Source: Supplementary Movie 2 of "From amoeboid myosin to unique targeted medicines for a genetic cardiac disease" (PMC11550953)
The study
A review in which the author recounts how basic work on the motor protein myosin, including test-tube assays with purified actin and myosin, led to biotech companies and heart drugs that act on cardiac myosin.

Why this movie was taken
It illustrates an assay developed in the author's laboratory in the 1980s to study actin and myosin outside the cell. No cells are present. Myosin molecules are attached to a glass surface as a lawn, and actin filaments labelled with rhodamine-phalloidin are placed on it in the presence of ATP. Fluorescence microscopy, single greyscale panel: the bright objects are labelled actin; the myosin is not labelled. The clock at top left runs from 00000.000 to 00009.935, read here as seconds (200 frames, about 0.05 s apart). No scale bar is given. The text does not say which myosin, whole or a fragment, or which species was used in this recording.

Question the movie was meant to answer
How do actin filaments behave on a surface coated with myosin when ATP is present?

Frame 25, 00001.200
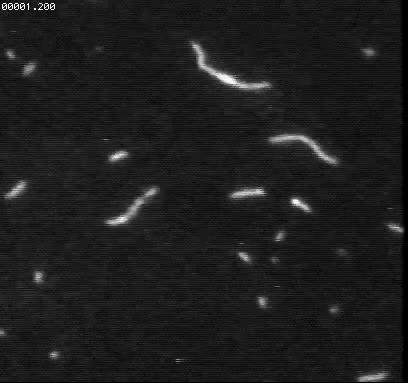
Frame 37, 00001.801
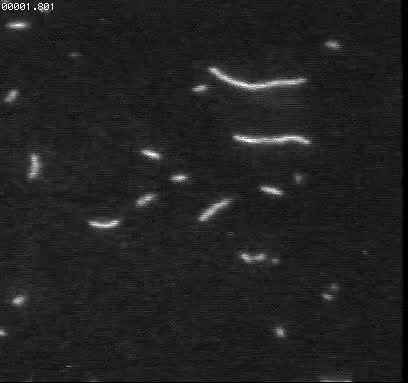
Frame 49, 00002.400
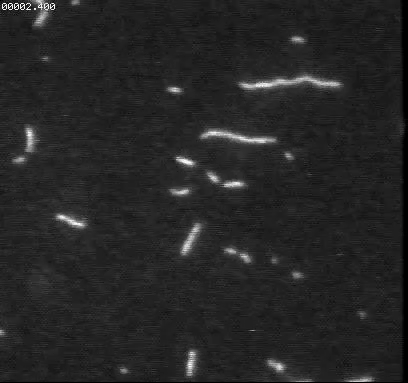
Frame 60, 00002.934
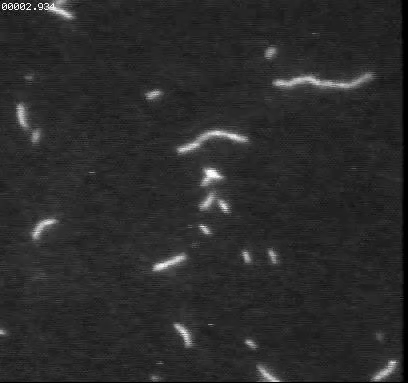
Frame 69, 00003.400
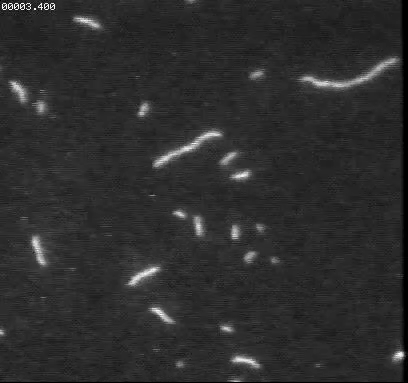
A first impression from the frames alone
Head-on encounters with a long filament sometimes become guided antiparallel sliding along its side. Seen: a mid-length filament twice meets the central filament, turns its tip rearward and runs along it to the tail. A third case was not counted in the summary: near 0.6-1.7 s a short fragment meets the front of the upper long filament and stays on its curved body until it peels off near the tail. Following a bend is harder to explain by chance than a straight crossing. Many other encounters are plain crossings. Known: aligned encounters in dilute gliding actin are usually weak and favour acute angles. Inference: a long filament may act as a side wall, or occupy the heads the newcomer would need, so the free tip is recaptured alongside it. Whether target length or approach angle decides the outcome is open.

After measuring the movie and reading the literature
Apparent side-guiding of actin filaments fits chance turning
Of three proposed cases in which a long actin filament guides a shorter oncoming one along its side, only one looks like that throughout, and filaments in this recording turn about as much when they meet nobody, so guidance is not demonstrated.

The claim is that a long gliding actin filament sometimes acts as a rail, turning an oncoming filament so that it slides antiparallel along its side. Of three cases offered, one looks like this throughout. The decisive experiments, changing motor density or crowding, cannot be done on a recording, and there is no replicate: the other movie shows a dividing cell.

The first case (frames 114-131) is the best. A mid-length filament meets the underside of the central filament about 40 degrees from head-on, lines up with it and leaves past its tail without crossing. It goes on bending the same way alone, for a net turn of 71 degrees.

The second (frames 171-189) is weaker than described. The newcomer was already curving before contact. It then ran roughly parallel across a visible dark gap, its tip 10-13 pixels from the other's centreline, and met it again near the tail, swinging behind.

The third (frames 13-35) is a crossing. The fragment overlaps the long filament, stalls for about five frames, appears as haze above and then a blur below, and leaves on its incoming heading, -169 against -167 degrees. The stall may mean a loosened grip; that is inference.

Do filaments turn more when they meet? Over 44 linked passages, heading changes (rms 44 degrees, bootstrap 32-55; median 25) match contact-free stretches of equal duration (rms 41; median 25). The first case's newcomer fell just outside the linking cut-off; adding it gives 44.5. Free filaments wander strongly: 14-17% of 15-18-frame stretches turn more than 60 degrees. Real free paths moved to the first two contact points fail to cross the partner 17% of the time in each.

Some measurements lean the other way. Two failures to cross would together be about 3% if independent, though both were chosen by eye. Few transplanted paths (4%) track either observed path closely. The long filament's tip in the second case bent at contact. The overall test would notice 40 extra degrees in every passage, not 25, and not a few guided ones. Dwell time was uninformative: an implanted perfect follower was hardly distinguishable at shallow angles.

The source review uses the movie only to illustrate the velocity assay. Published statistics already say that dilute actin collisions change direction little, with weak alignment at acute angles; strong stop, bend and align behaviour is described on fluid membranes. One unexplained passage remains, of a known kind.

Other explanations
1. Genuine side-wall guidance at shallow antiparallel contact, in event A only (about 12%): for, A's turn starts at contact, brings it parallel, and it leaves on the side it came from; against, it keeps bending the same way alone, and there is no excess turning over 44 passages. B has a visible gap and C crosses. 
2. Competition for myosin heads or steric stalling at contact (about 25% that it contributes somewhere; not exclusive of the best explanation): for, C's stall and blur, and the bending long tip in B; against, no excess turning overall; myosin is unseen and a very short fragment may wobble unaided. Untested. 
3. Optical merging making close filaments look joined: applies to parts of A and C, where two filaments cannot be separated; does not explain A's exit side. 
4. Splice or repeated frames: no evidence; frame-to-frame differences are steady with a small alternation.

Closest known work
Nearest: PMC5489493 (opened): actin gliding on myosin, collision statistics of incoming and outgoing angle. It says dilute collisions change direction only slightly, with weak alignment effects only below 60 deg. Same kind of assay and same question, with many scored collisions; this case differs only in following single passages along a long partner. Nothing is left as new beyond one anecdotal event. 
PMC9095588 (opened): on fluid membrane, filaments stop, bend the tip and align; on glass, motors can push filaments over each other. The guided mechanism, but on another surface and with crowding polymer. 
PMC7749307 (opened): theory; obtuse collisions align antipolar under nematic rules; no filaments measured. 
PMC11129142 (opened): steric collisions give nematic symmetry; planar actin collisions slightly polar. 
PMC8017684: tried, not openly available. Ref. 31 of PMC5489493, the source of the dilute data, was not opened.

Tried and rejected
Dwell near the partner versus transplanted free paths: observed dwell was not longer, but a perfect implanted follower was matched by the null with P=0.43 at 20 deg, 0.24 at 40, 0.06 at 60 and 0.02 at 90, so it is not used as evidence. A check used a static lab path, offset by ~7 px; replaced by hand-read contours in a check. Pair comparison: 10 pairs, axis angle 38 deg in and 36 out, polar angle 57 in and 66 out; too few, and some share a filament. Partner length: only 7 passages with large merged area, too few. A fragment pinned near (245,257) for the whole movie is the short neighbour beside the central filament in frames 137-175; it must not be counted as guided sliding.

